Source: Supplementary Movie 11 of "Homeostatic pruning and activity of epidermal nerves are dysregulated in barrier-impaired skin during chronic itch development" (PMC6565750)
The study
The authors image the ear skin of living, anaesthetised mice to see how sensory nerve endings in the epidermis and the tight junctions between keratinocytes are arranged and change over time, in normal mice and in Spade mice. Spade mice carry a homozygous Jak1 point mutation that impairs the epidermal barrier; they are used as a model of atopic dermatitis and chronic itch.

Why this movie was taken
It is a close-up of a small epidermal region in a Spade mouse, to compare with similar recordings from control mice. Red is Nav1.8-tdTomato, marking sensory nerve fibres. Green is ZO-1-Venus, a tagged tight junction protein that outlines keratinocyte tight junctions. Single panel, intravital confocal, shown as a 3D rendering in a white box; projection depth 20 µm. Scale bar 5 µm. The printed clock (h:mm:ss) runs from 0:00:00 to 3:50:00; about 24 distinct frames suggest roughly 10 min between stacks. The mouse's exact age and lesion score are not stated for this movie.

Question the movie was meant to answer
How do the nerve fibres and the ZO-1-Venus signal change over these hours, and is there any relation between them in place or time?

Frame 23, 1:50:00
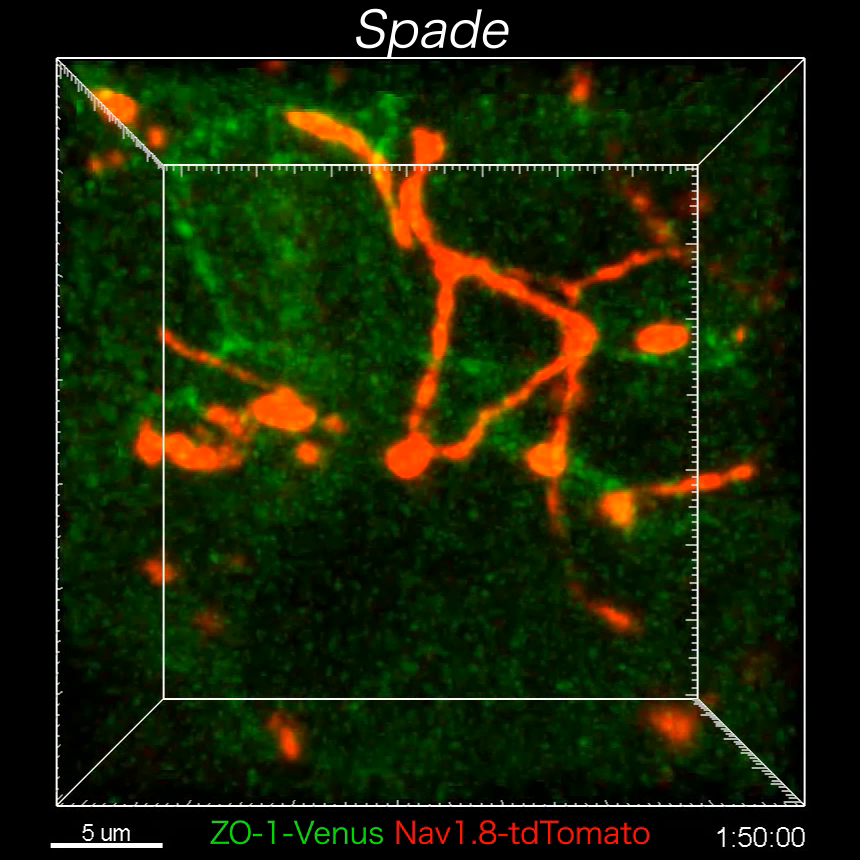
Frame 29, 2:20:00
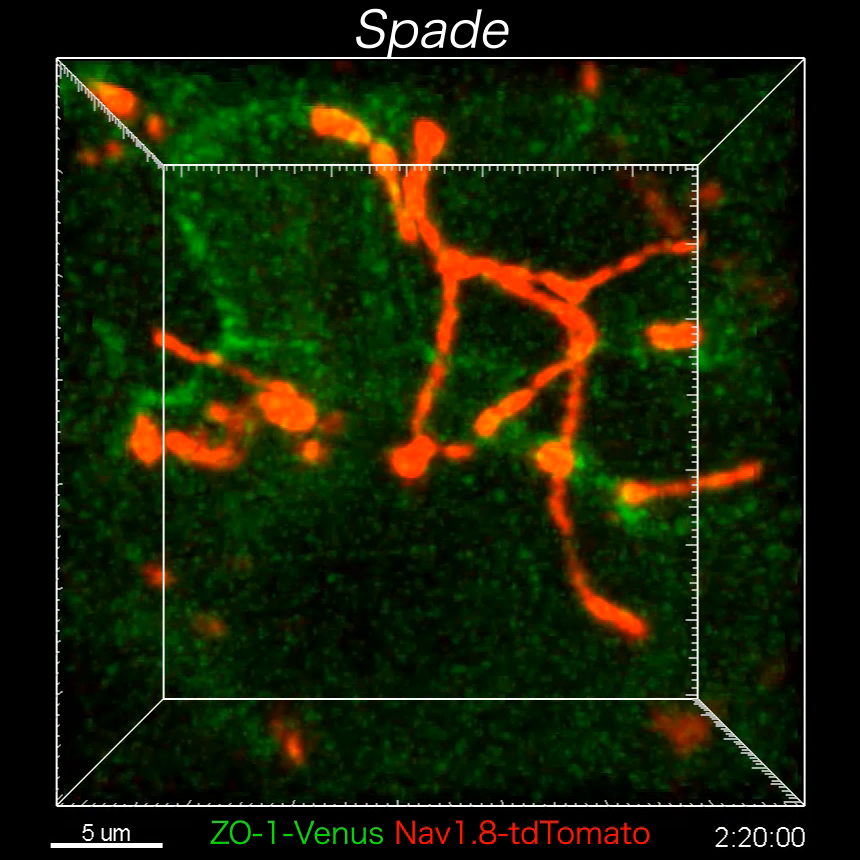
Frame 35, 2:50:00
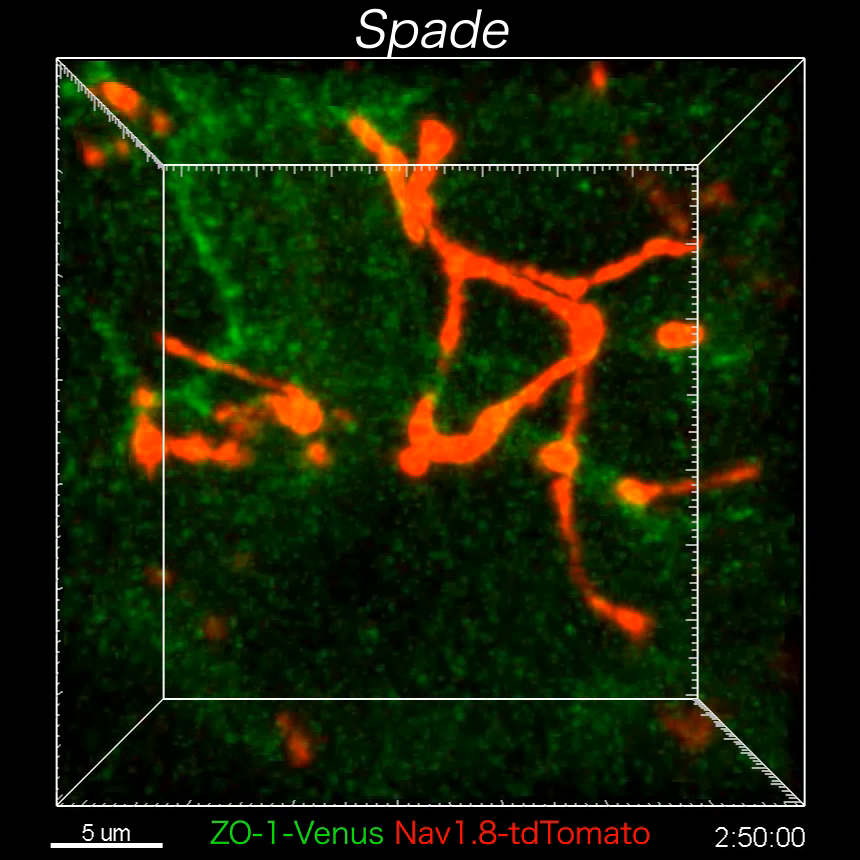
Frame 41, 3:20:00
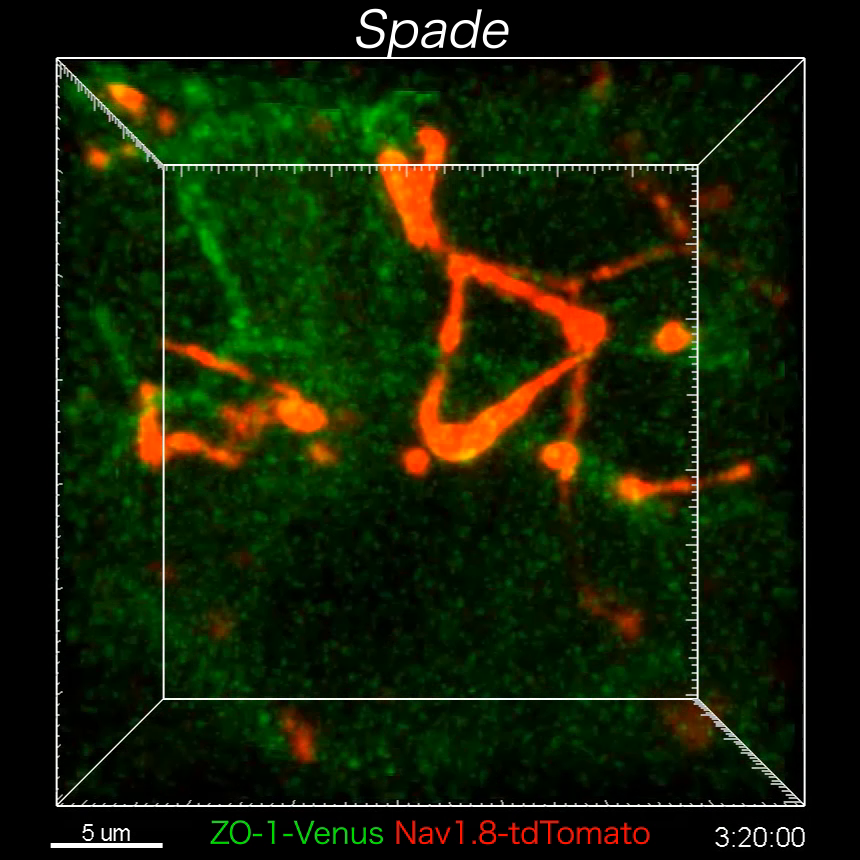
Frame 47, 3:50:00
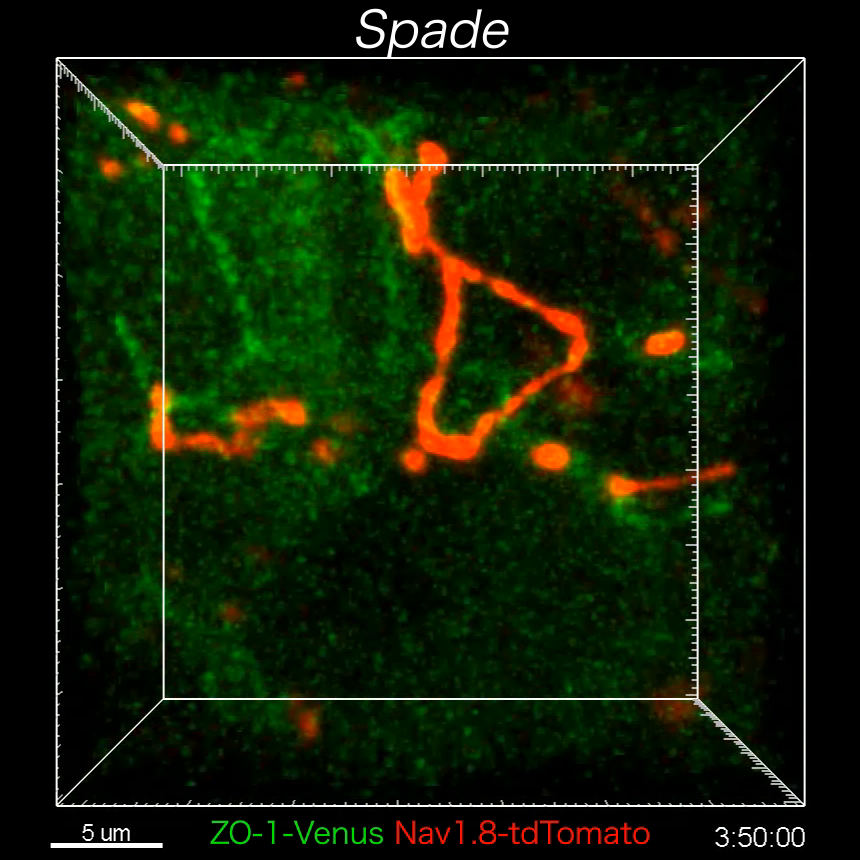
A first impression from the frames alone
The brief ZO-1 flare coincides with rebuilding a smooth loop, not with cutting it. Seen: at 3:00 the descending branch is only faintly bridged, with a slight Venus overlap at its base. At 3:10 the strong accumulation follows the contour of the bend, and by 3:20-3:30 it has largely gone while the branch joins the bend smoothly and thickens. The bead separates in the same interval. Inference: the contact may reshape the node, removing a side swelling and enclosing a continuous path, instead of pruning the main fibre. It could also be a ZO-1-bearing keratinocyte fold or vesicle passing over the axon.

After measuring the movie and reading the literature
Brief ZO-1 flare on a remodelling nerve bend
In one Spade mouse recording, a tight junction protein lit up for about ten minutes on a bend of a sensory nerve fibre that was not cut through; a side bead drew apart in the same interval, but the broken arm had begun to re-bridge before the strong flare, and a neighbouring arm rejoined without any flare.

The first reader saw a short ZO-1 flare on a bend of a sensory fibre in Spade epidermis and proposed that it accompanies rebuilding of a smooth loop rather than cutting.

What could not be tested comes first. The movies are projections, so the depth of ZO-1 relative to the axon is unknown. Stacks are 10 min apart, so the order of events within the flare interval is unknown. Nothing here perturbs the contact.

The flare itself is real. Strong green covers 41 pixels at the bend at 3:00, 1285 at 3:10 and 127 at 3:20. It hugs the outer side of the bend over about 6 by 4 µm, and 31% of it lies outside bright red. Other bright nerve swellings do not change in that frame. The wider Movie 7, which covers the same nerves, and the authors' split-channel figure show it too; these are the same event.

The timing weakens a rebuilding role. The descending arm is nearly broken at 2:50, faintly bridged at 3:00, no stronger during the flare, and thick only at 3:30; both renderings agree. Earlier, the diagonal arm of the same loop broke and rejoined with green at baseline. The bead does draw apart between 3:00 and 3:10, but lies against the bend again later, and Movie 7 shows only a shallow dip there. Shape change in that interval ranks at the 98.6th percentile in the close-up but the 92nd in Movie 7.

I examined three flares in all. A second Spade flare, at 0:40 in Movie 7, sits on a curled twig that is not cut and whose shape change was ordinary. In control Movie 10 a ZO-1 patch appears and grows as a loop arm disappears. So the main fibre stayed uncut in 2 of 2 Spade flares and lost an arm in 1 of 1 control flare, which matches the paper's contrast. Rejoining and bead separation were seen with 1 of 3. Movies 5, 6 and 8 gave no clear case.

The best reading is a brief contact, probably by a keratinocyte (inferred), on a bend that was already remodelling.

The source paper reports this flare, says the fibre was not pruned and suggests that keratinocytes remodel nerve layout; it also counts static ZO-1 accumulations around Spade nerves. Junctional proteins gathering on sensory neurites are known from fly and zebrafish sheaths. What is left is timing detail from one event.

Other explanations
1. Incomplete or aborted pruning, close to the authors' framing, about 15%. For: in control Movie 10 the ZO-1 patch starts at the same 6-min frame as red loss in the loop arm and grows with it (red 213, 172, 92, 44, 55; patch pixels 0, 181, 624, 642, 245); the bead gap appears at 3:10. Against: the bead lies against the bend again later, and Movie 7 barely resolves the gap.

2. Active reshaping or rejoining of the node by the contact (first reader), about 8%. For: bead separation, large shape change, smooth loop afterwards. Against: earlier re-bridging, rejoining without a flare, 0 independent repeats, and only the 92nd percentile in Movie 7.

3. A fold, vesicle or the nearby junction passing over or under the axon at another depth, about 10%. For: neighbouring ZO-1 band; depth untestable here. Against: the flare matches the bend contour and no travel is seen at 10-min sampling.

4. Bleed-through, clipping or display artefact, about 2%. For: clipped red could hide a real red rise. Against: green outside red; bright red structures nearby unchanged in that frame; also present in Supplementary Fig. 4e and Movie 7 (same recording).

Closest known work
PMC6565750 (source, opened): nearest. Same event, same 'not pruned' conclusion, same remodelling idea, plus static ZO-1 accumulations around Spade nerves (Fig. 1d,e). Left as new: only the timing detail (arm re-bridging before the flare, a rejoin without one, a bead drawing apart during it), from one event.

PMC6450671 (opened by search passages): fly and zebrafish epidermal sheaths around sensory neurites recruit PIP2, actin and junctional proteins; in fly, sheaths stabilise dendrites. Differs: lasting sheaths, not a ten-minute flare; not mouse ZO-1.

PMC10791129 (opened by search passages): human keratinocytes ensheath epidermal fibres, with connexin 43 contacts; static, no ZO-1 flare in the passages read.

PMC5127639 (not opened, abstract): epidermal tight junction replacement in vivo; not about nerve contacts.

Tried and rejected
Bleed-through or clipping: rejected as sole cause by green outside red and stable green in other bright structures. Duplicate frames: accounted for. A fixed-threshold blob list did not isolate the links; replaced by a weakest-link test. Movie 7 transient search recovered the known flare (rank 2) and the 0:40 event (rank 1); four more candidates looked weaker: one fibre brightening twice, a slight rise at a twig base, and a green patch lasting more than one stack. Same search recovered the Movie 10 patch. Unusual shape change with flares: mixed. Bead gap in Movie 7: tested, not clearly resolved. An earlier idea that flares prefer curls or bends was dropped: three events, and no test against how common bends are. Depth: not testable in projections.

